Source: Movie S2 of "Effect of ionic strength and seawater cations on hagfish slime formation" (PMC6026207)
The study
The authors collect slime exudate from anaesthetised Atlantic hagfish (Myxine glutinosa), store it in oil or a stabilizing buffer, mix it with waters of different salt content, and test how ionic strength and seawater cations affect the slime. The exudate contains mucin vesicles and skeins; each skein is a single coiled protein thread, up to 30 cm long and 1-3 µm in diameter.

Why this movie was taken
It shows skeins exposed to Milli-Q (ion-free) water, for comparison with seawater. It is transmitted-light microscopy (20x or 40x objectives) with no stain or fluorescent marker, so colours report nothing specific. The file joins normal-speed and slow-motion sequences, one view at a time. The opening colour view has a 100 µm scale bar. The closing greyscale view is labelled "hagfish skein in ion free water" and "1 s movie equal 30 ms"; high-speed recordings were made at 1000 frames per second. No running clock is visible in the first or last frame, and playback speed differs between sequences.

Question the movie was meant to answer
How do the skeins behave in water without ions, where on the skein does any change occur, and how fast?

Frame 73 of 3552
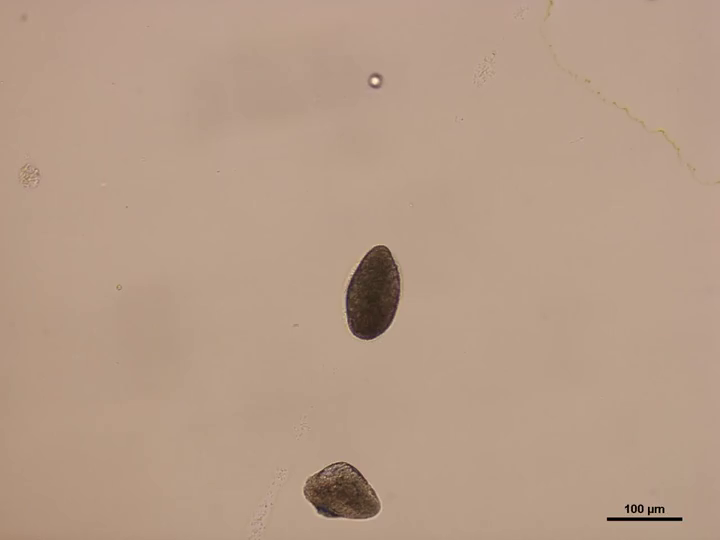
Hagfish slime is built from two secreted parts. Gland thread cells each make one intermediate-filament-rich protein thread, packed into a skein, and gland mucous cells make mucin vesicles. Both cell types rupture as they leave the slime gland. In seawater, other work shows that vesicles swell and burst, skeins unravel, and the threads and mucin trap water in a soft network that can clog a predator's gills. What releases the coils is debated: proposals include dissolution of a protein "glue" between loops, relaxation of strain stored in the packed thread, and pulling by flow or attached mucin. Earlier work on this species held that vigorous mixing and mucus were both needed, whereas Pacific hagfish skeins unravel spontaneously in seawater (PMC4931674). Ion-free water tests whether salts are needed, since low ionic strength changes both protein solubility and charge repulsion between loops.

Here two skeins are still condensed. One is a smooth ovoid about 125 µm long, the other shorter and angular, perhaps deformed or seen obliquely. Both look dark because tightly packed thread scatters transmitted light, and neither visibly sheds loops. A thin, kinked, beaded line crossing one corner is probably the edge of a fluid film rather than released thread, since it is not attached to either skein. The small granular patches could be vesicle remnants or cell debris; intact mucin vesicles are not clearly identifiable. One frame cannot show whether the water has already reached these skeins or whether unravelling has begun.

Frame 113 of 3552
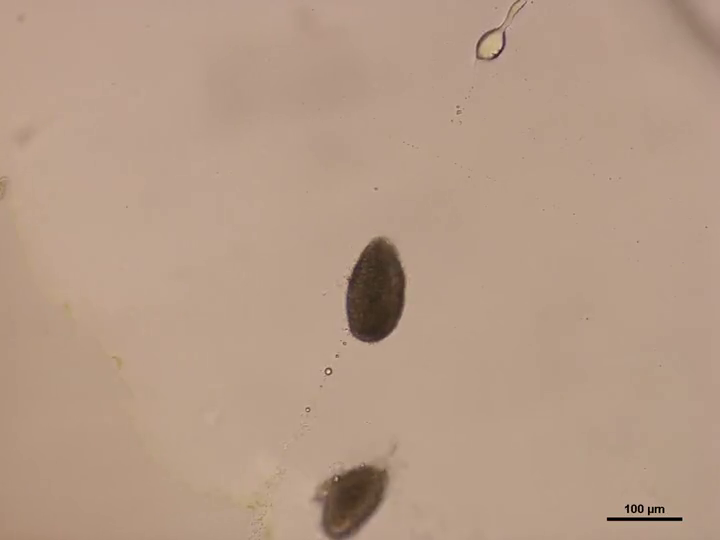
The water has now probably reached both skeins, and their outer thread loops start to loosen almost at once. A sharp fluid boundary sweeps past, leaving round droplets behind, as expected if water displaces storage oil.

Before contact the skeins are unchanged. Afterward, the ovoid skein loses its smooth rim, becomes rough, especially at its pointed end, and lengthens from about 125 to 140 µm, though changed refraction may exaggerate this. The second skein shifts from angular to ovoid just after the front passes, gains a hazy margin, then extends a wisp that is probably loosened thread. Its earlier shape may have been imposed by confinement in the oil.

Hydration probably weakens adhesion between surface loops and lets packed strain relax, but the passing interface also pulls on them. Both cores remain dense, so this is peripheral loosening, not full unravelling.

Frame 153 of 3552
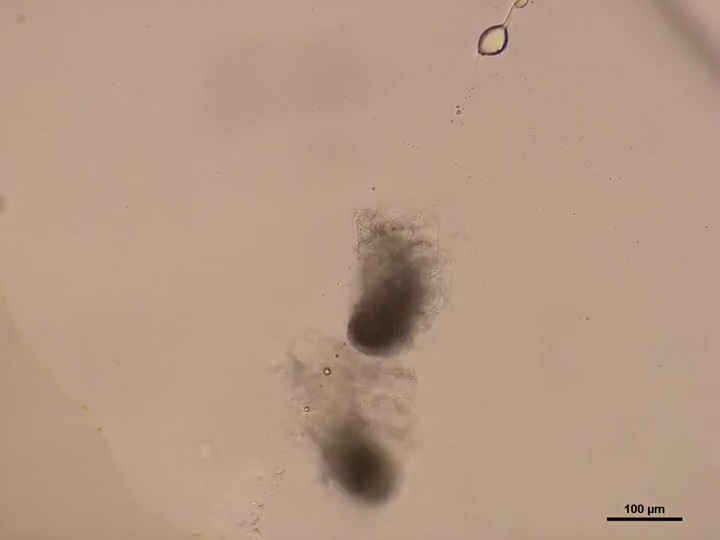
Both skeins now come apart in earnest, releasing many loops at once as a tangled cloud rather than paying out one strand from a single point. The lower skein leads, shedding a mesh that spreads more than 100 µm from its core toward its neighbour. The upper skein frays first at its pointed end, then along one flank; loosening next sweeps back through the body, faster late in the interval, while the blunt end stays dense. The whole structure lengthens from about 140 to 190 µm.

Nearby droplets barely move, unless they are stuck to the glass, which weakens my earlier suggestion that the passing interface pulls the loops free. Stored coil strain, together with hydration and poorly screened charge repulsion, probably drives the expansion. Each opened layer would let water reach the next, which could explain the inward progression and acceleration. Both skeins open from the same side, so intrinsic skein polarity or the water's approach could set the direction.

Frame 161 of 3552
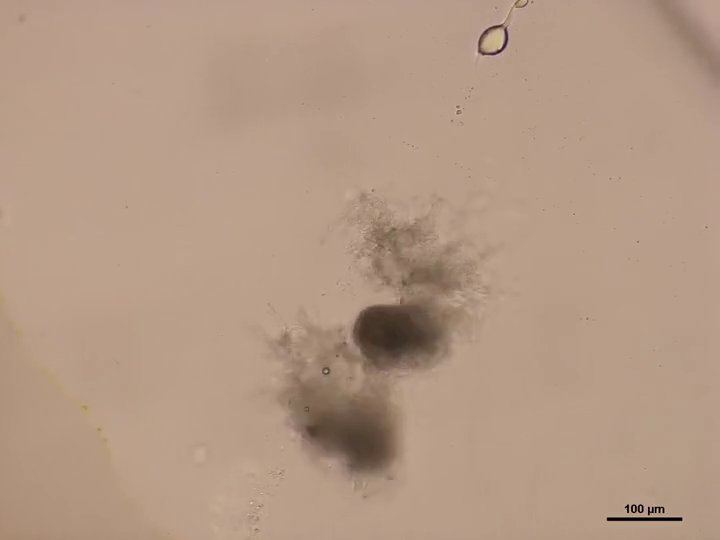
Both skeins keep unravelling, and loop release now deforms and turns the packed cores as well as stripping their surfaces. Most of the change is abrupt, possibly across a cut in the movie, and is followed by slower spreading. The upper core swings from steep to nearly level while its shed loops form a separate cloud, joined by a narrow bridge. Because each skein is one thread, that cloud probably remains continuous with the core. The core then broadens from roughly 110 to 130 µm as its frayed end and lower flank loosen, while the blunt end stays smooth.

The lower skein first bulges sideways, then becomes broad and more translucent, so loops are probably separating deep inside it. Fine strands also emerge at its far end, so my suggestion of opening from one side describes only the start. Neighbouring droplets stay put, which favours locally released strain and loop repulsion, though water flow above the glass could still turn the core.

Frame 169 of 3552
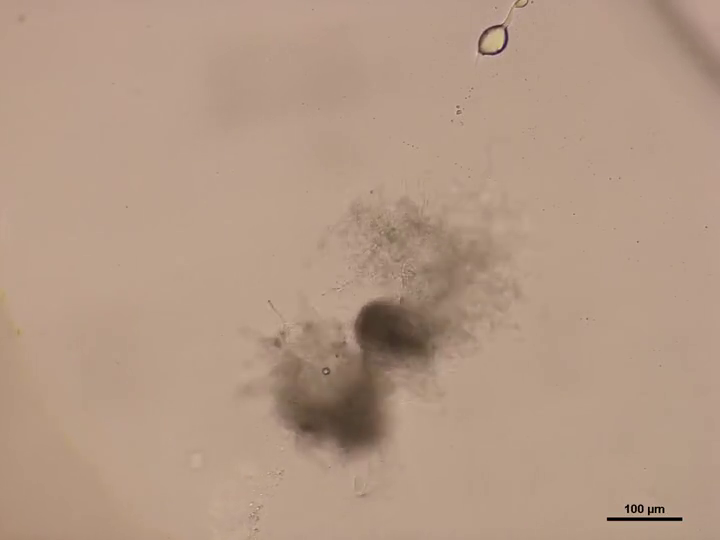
The upper skein keeps losing loops from its frayed end, so its dense core shortens from about 130 to 105 µm while the blunt end stays smooth and nearly fixed. Its broadening in the last interval was therefore probably a loosened layer about to come away, although the core also tilts, and foreshortening could add to the change. The shed cloud spreads sideways and thins as the loops separate, and more strands leave the lower flank.

The lower skein opens differently, turning into a crescent of dense thread around a pale hollow on its open side. Loops there have probably moved apart or been emptied from the interior, leaving the far wall packed. That wall draws toward the upper skein by some 30 µm, leaving a fine trailing strand behind, so the body is being pulled or is recoiling. The droplet beside the hollow stays put, again favouring internal strain or loop repulsion, but a fluid edge still shifts elsewhere, so local flow remains possible.

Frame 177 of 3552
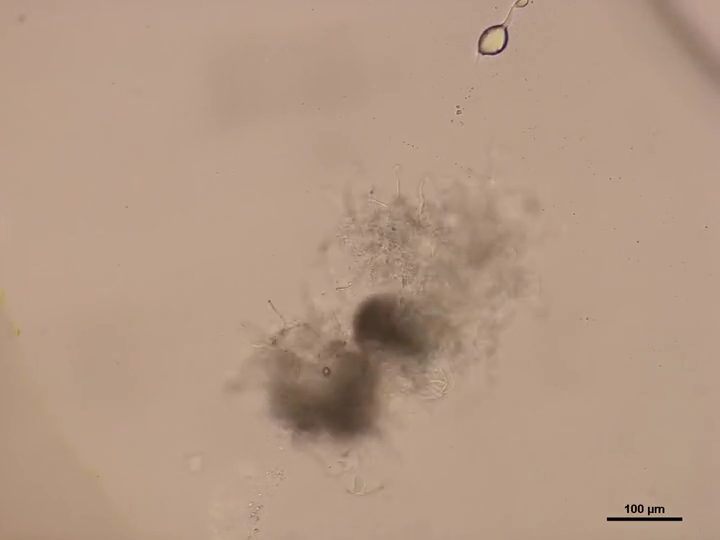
The lower skein keeps recoiling toward its neighbour, and its packed wall rises about 20 µm while the droplet lying over it stays put. The arm nearest the upper skein thickens and now abuts that core, so the pale hollow shrinks to a notch. My suggestion that its interior had been emptied is therefore weaker; loops were more likely displaced and are now sliding or tilting back. Because the strand trailing below is left behind, tension in tangled thread could be drawing the wall upward, though local flow remains possible.

The upper core barely moves at its smooth blunt end but grows more translucent at the frayed end. Its cloud spreads some 20 µm farther, and fine loops now stand out at its edge. Below the core, a bundle of parallel, curved strands comes into focus, probably thread that still keeps its coiled order. Most of this happens early, then nearly pauses, so release looks stepwise, unless a cut or uneven playback exaggerates it.

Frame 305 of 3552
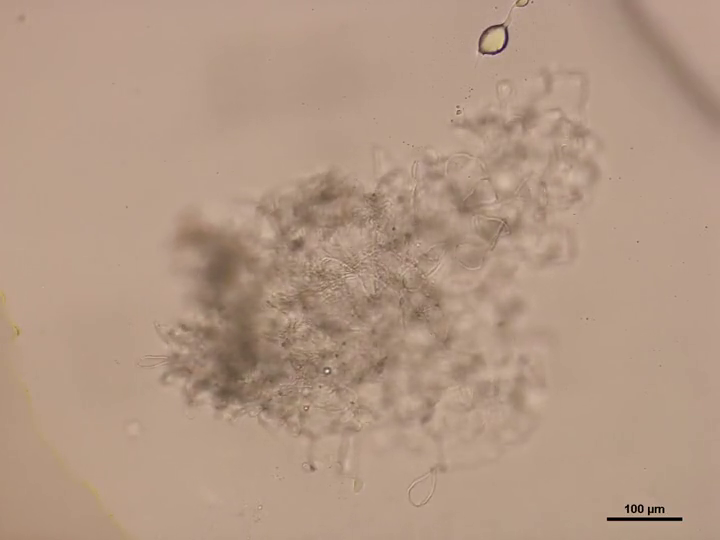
Both skeins now lose their compact form, and their loops merge into one open tangle. The upper skein's blunt end, the last smooth region, roughens early and then breaks up, so its resistance was only a delay. The tangle grows from about 410 to 610 µm across, with its far edge spreading mostly early. Later change is mainly slower loosening and displacement of the dense remnants.

Those remnants line up as a blurred column and shift 100-200 µm away from most of the released thread, while the droplet between them stays put. Expanding loops are probably pushing the packed thread aside, which fits this better than my earlier idea of tension drawing the lower wall upward, though flow above the glass remains possible.

Rounded hairpins at the margin and bundles of parallel strands inside suggest that the thread keeps some coiled shape. Ion-free water therefore permits extensive loosening, but these threads are not drawn out straight; that probably requires pulling or mixing.

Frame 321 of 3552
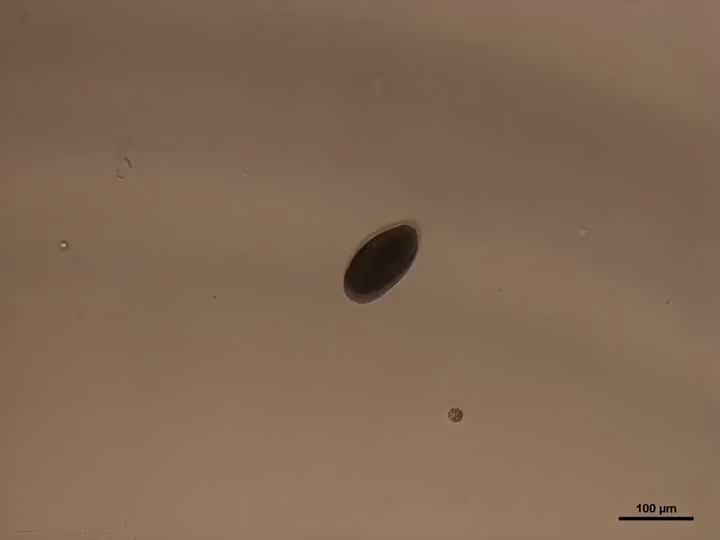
The sequence restarts with a different skein, alone and still fully packed, so this is a second trial and not the earlier tangle recondensing. One thread is held here in a smooth, opaque ovoid about 130 µm long, with no loops escaping and no change in size or position within the new view. Because this skein has no neighbour, any later opening can be attributed to it without the contact and tangling that complicated the first pair.

The broad shadow now crossing the field probably comes from the water being added, or from its pipette. The pale rim that appears around the skein probably results from that altered lighting, since the dense outline inside it does not swell or fray. A faint, straight strand lies beside one flank but cannot be shown to be its thread. The granular sphere nearby, about 20 µm wide, may be a vesicle cluster or cell remnant, and it too is unchanged.

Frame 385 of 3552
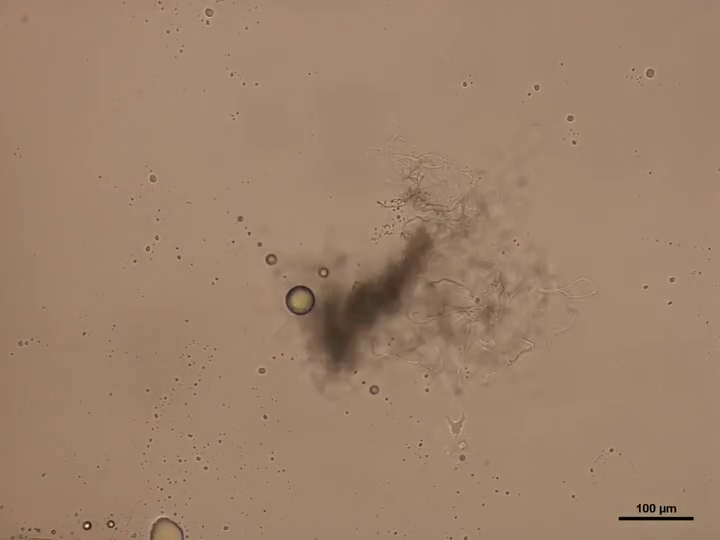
The lone skein unravels extensively, so neither a neighbour nor salt is needed to release the loops. Water has apparently passed it while it is still a compact ovoid, with droplets left around it and only a fine fringe at its lower end. The opposite tip, the narrower of the two, then frays first and sheds a cloud sideways. Because wetting does not open both ends equally, intrinsic skein polarity becomes likelier, though local flow could also select the end. In other work, the thread in the apical part of the gland thread cell has no obvious coiling pattern, unlike the ordered loops elsewhere (PMC4931674), so the two ends of a skein need not hold equally well.

The core shortens from about 130 to 85 µm and turns. The lower end then opens too, and the remaining mass quickly becomes a translucent, bent band beside a tangle spanning 400 µm or more. The standstill midway is probably a playback hold, since the shadow freezes too. Large droplets stay fixed, but a small one near the core shifts, so stored strain and charge repulsion may act alongside local flow.

The granular sphere breaks down into an irregular remnant before the skein frays, consistent with water-sensitive vesicles or a cell remnant.

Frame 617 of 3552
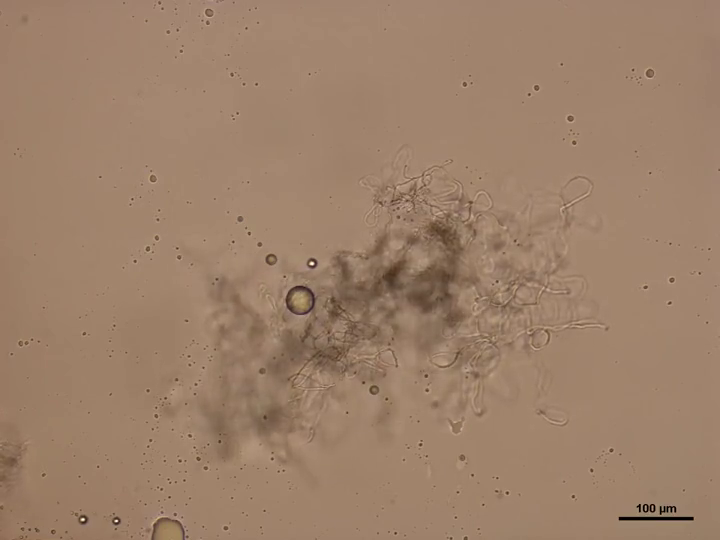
The lone skein now loses its last packed region. The dense band loosens into an open mesh with pale gaps, and the end that resisted longest sheds a large cloud past the fixed droplet. The tangle widens from about 400 to 590 µm, mostly on this newly opened side and mostly early; later the cloud mainly drifts and spreads slowly. Release probably slows because most stored strain is spent and the separated loops touch and repel one another less, while water drag resists further movement.

On the side that opened first, the margin advances little, but its blurred thread resolves into rounded hairpins tens of micrometres long, probably as loops move into focus. Ion-free water thus separates loops without straightening them. A skein can hold centimetres of thread, so full extension probably needs pulling or mixing. Another dark mass drifting into view suggests that weak flow still helps spread the loops.

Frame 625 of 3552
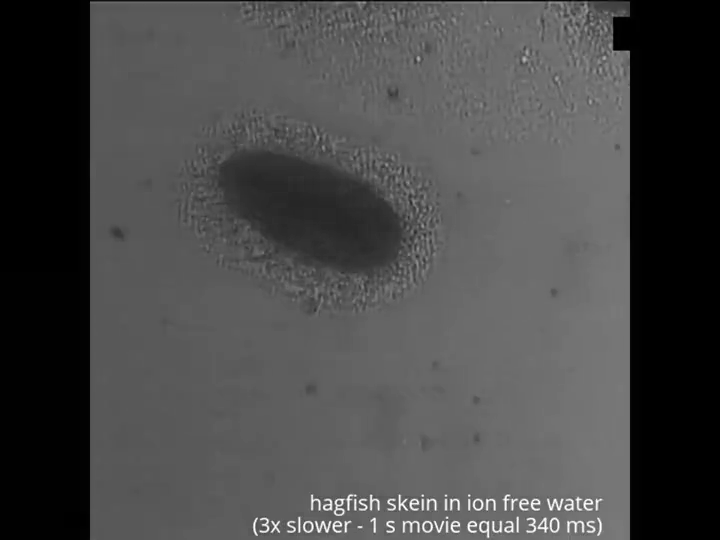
The sequence moves to a third trial, in which a new skein is still fully packed, so the earlier tangle has not re-coiled. Its single thread forms a smooth, opaque ovoid about twice as long as wide, with no fraying at either end and no loops escaping since the view began. Tight coil packing is therefore holding for now, though whether water has reached this skein cannot be told.

A granular halo surrounds the skein like a sleeve. The same texture lies in patches well away from it, so this is probably not loosened thread; fine droplets of storage fluid trapped around the skein, or vesicle and cell debris, fit better. If it is trapped fluid, it could delay or steer the water's access to the coils.

The label gives the first time calibration, 340 ms of real time per movie second, so any release here can be timed. With no scale bar, distances are best judged against skein length.

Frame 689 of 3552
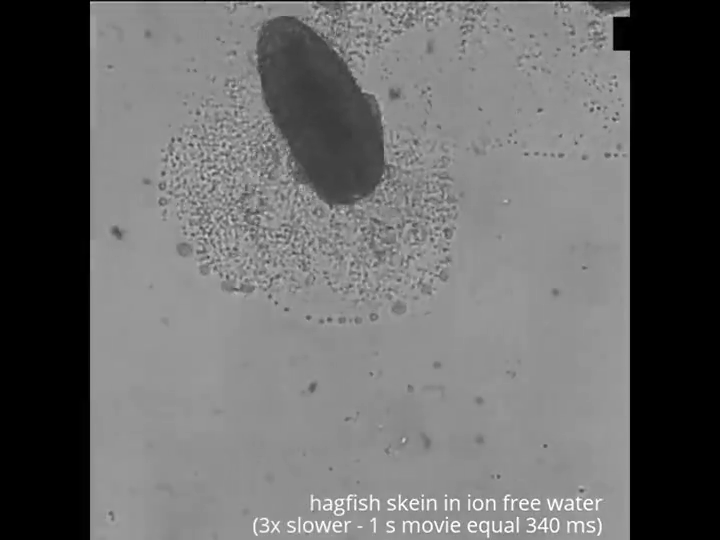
The water front reaches this skein and drags it bodily, but the thread stays packed. As the curved fluid boundary sweeps over, the skein turns by roughly 40° and shifts about half its length in the front's direction, then nearly stops once the front has gone. Its length hardly changes and no loops escape, so interfacial pull strong enough to move a skein is not enough by itself to unravel it at once.

The granular material stays on the glass where the skein had been, edged by an arc of beaded droplets. This supports trapped storage fluid, probably oil breaking up as water displaces it, rather than loosened thread. Small bulges appear on both flanks with the passing front but do not visibly grow; they could be clinging oil or the first lifted loops.

The near stillness afterward, broken only by a small nudge, lasts about a third of a second if playback is 25-30 frames per second. Residual oil, or time for water to penetrate and weaken adhesion between loops, could explain this lag.

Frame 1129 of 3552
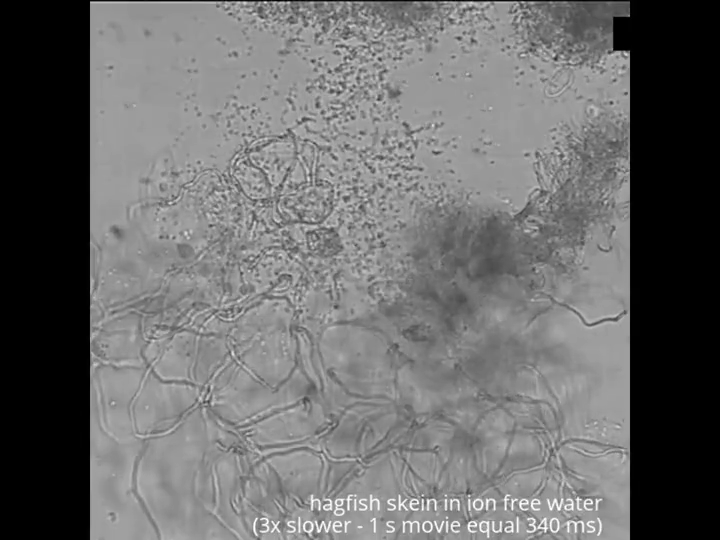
This skein, still packed after the front passed, is swung by a second pulse of flow and then unravels from one end and along its length, as in the lone trial. If playback is 25-30 frames per second, the pulse turns it one way and then more than 50° back within about 0.2 s. Thread then trails from its narrower end about 0.3 s into the interval, roughly 0.7 s after the front crossed, so flow may have helped start the release. During the swing one flank bulge stands off as a round droplet, so it was probably oil.

The end that opens had lain farther from the granular patch, while the opposite end stays smooth and opaque. Loops next peel from one flank as the body bends, and 2-3 s in the resistant end bursts into a brush of fine strands. The loosening body stretches to nearly twice its packed length before it tapers and necks into two hazy remnants, 5-6 s after the interval began. Repeated opening from a narrow end strengthens the case for intrinsic skein polarity. Much of the granular patch stays put while the body swings and stretches, favouring local loop expansion over bulk flow at this later stage, although the beaded arc is swept away. The freed thread forms broad curves and hairpins, so it remains slack: ion-free water releases the loops without pulling them straight.

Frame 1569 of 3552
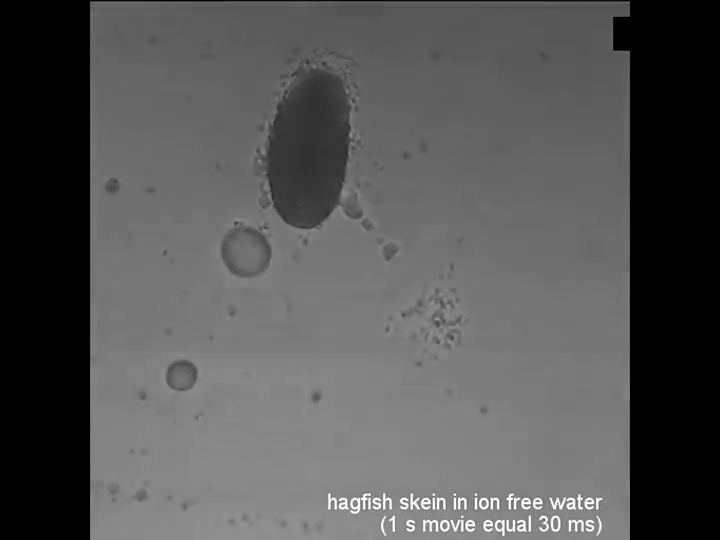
A fourth trial begins with one tightly packed skein, so nothing here continues the previous unravelling. The thread mass stays an opaque ovoid about twice as long as wide and keeps its place, but within roughly 0.4 s of real time (30 ms per movie second, assuming 25-30 frames per second) its narrower tip starts to loosen. The crisp rim there turns ragged and creeps outward, fine lines appear among the granules just beyond it, and the outline gains about 5% in length and width, while the blunt end stays sharp and fixed. Water, or a wetted film, has therefore probably reached the outer coils although no fluid edge has visibly crossed the skein. The neighbouring spheres, likely oil droplets, and the detached granule patch stay put, so this first step needs no strong flow.

The lighting also shifts strongly midway, and the skein appears pale and blurred before its dark outline returns. This is probably approaching water bending the illumination, because the spheres shade and recover with it; the whole thread did not loosen and repack. Residual refraction could exaggerate the small swelling, but hardly explains one ragged end beside a sharp one.

The granules along the flanks show no obvious swelling or bursting, so most of the skein may still be shielded by storage fluid.

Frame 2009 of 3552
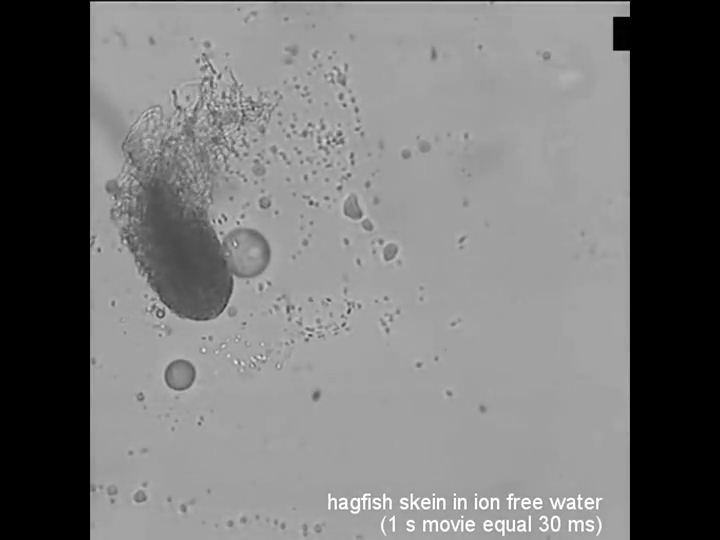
Flow now sweeps this skein, and it unravels further from the narrow end that was already ragged while the rest stays packed. If playback is 25-30 frames per second, the interval lasts about 0.5 s. Free strands stand off that end about 0.1 s in, as the disturbance arrives and before the skein itself moves. The current then scatters the granules and carries the skein away from the large droplet, partly back, and away again, all within about 0.05 s. It next drifts back more slowly, touches the droplet and keeps sliding slowly along it, blunt end first, trailing a cloud of loops. The blunt end stays smooth.

The same end keeps opening through these reversals, which supports skein polarity, but drag on loops trailing behind could help pull them off. After the core slows, loops still lift from the frayed end and one flank, as expected if water penetration and released coil strain continue the process. Orderly, side-by-side arcs suggest the coils separate in layers.

The granules disperse as discrete particles without visible swelling, so they could be vesicles or remnants as well as the oil I favoured.

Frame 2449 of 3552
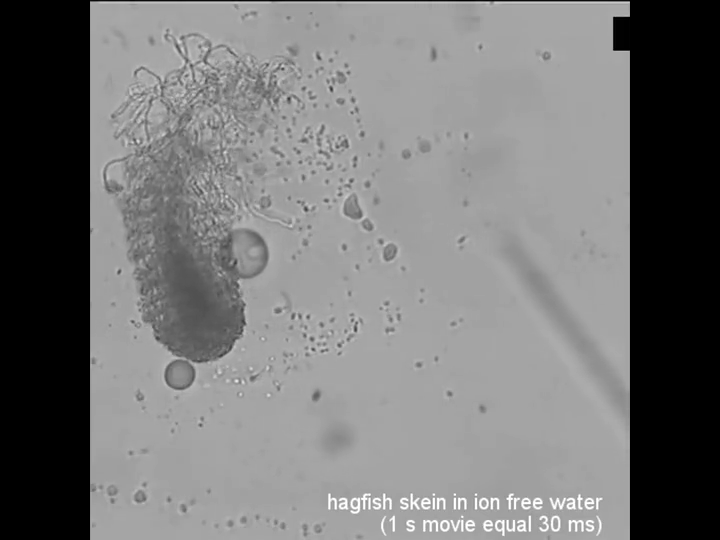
The skein loosens progressively from its frayed end toward its blunt end over about 0.5 s, assuming 25-30 frames per second. Packed thread along the body turns into translucent, still roughly side-by-side coils, and the dense core retreats into the blunt third. That end stays smooth for most of the interval, then roughens all round, so polarity sets the order of release rather than sparing one end.

The blunt tip advances about a quarter of the earlier core's length, slowing as it nears the small droplet, while the loop cloud extends the opposite way. An out-of-focus rod drifting past shows flow above the glass in roughly the tip's direction, but it cannot easily explain growth both ways. Coils swelling apart, through hydration and released strain, probably do much of the pushing.

Freed loops resolve into rounded hairpins, so the thread remains slack.

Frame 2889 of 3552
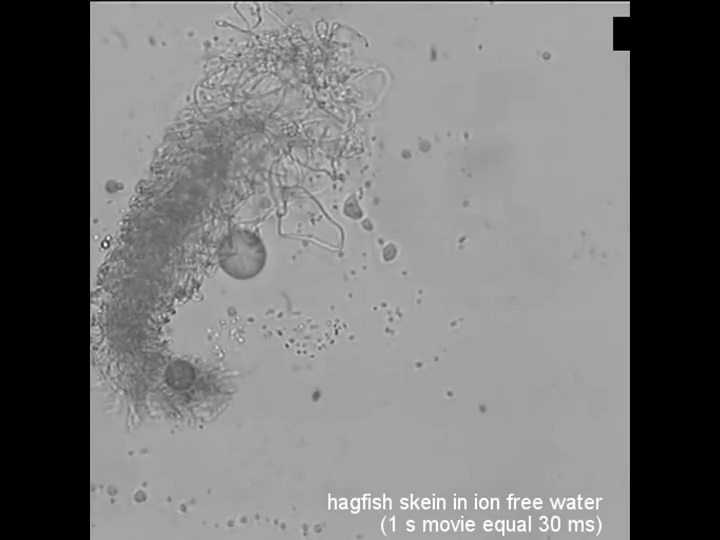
The skein's last packed end now opens, so loosening has reached both ends within roughly another 0.5 s, on the same playback assumption, leaving only a band of close coils along the body. The blunt tip slides across the small droplet, loses its dense rim and splays into a brush of fine strands by mid-interval. This repeats the brush in the third trial and supports polarity that delays release at one end. The body lengthens by about a third while growing more translucent, yet its flanks keep regular side-by-side arcs, so layers probably separate along the axis before they detach.

The body then bows into a crescent: the first-opened part swings one way and the middle the other, while both droplets stay put. Uniform flow cannot easily do this. Axial swelling against a snagged end, perhaps at the small droplet, could buckle it, though uneven expansion or swirling flow remains possible.

One flank loop opens from a folded strand into a wide, angular bight, still slack.

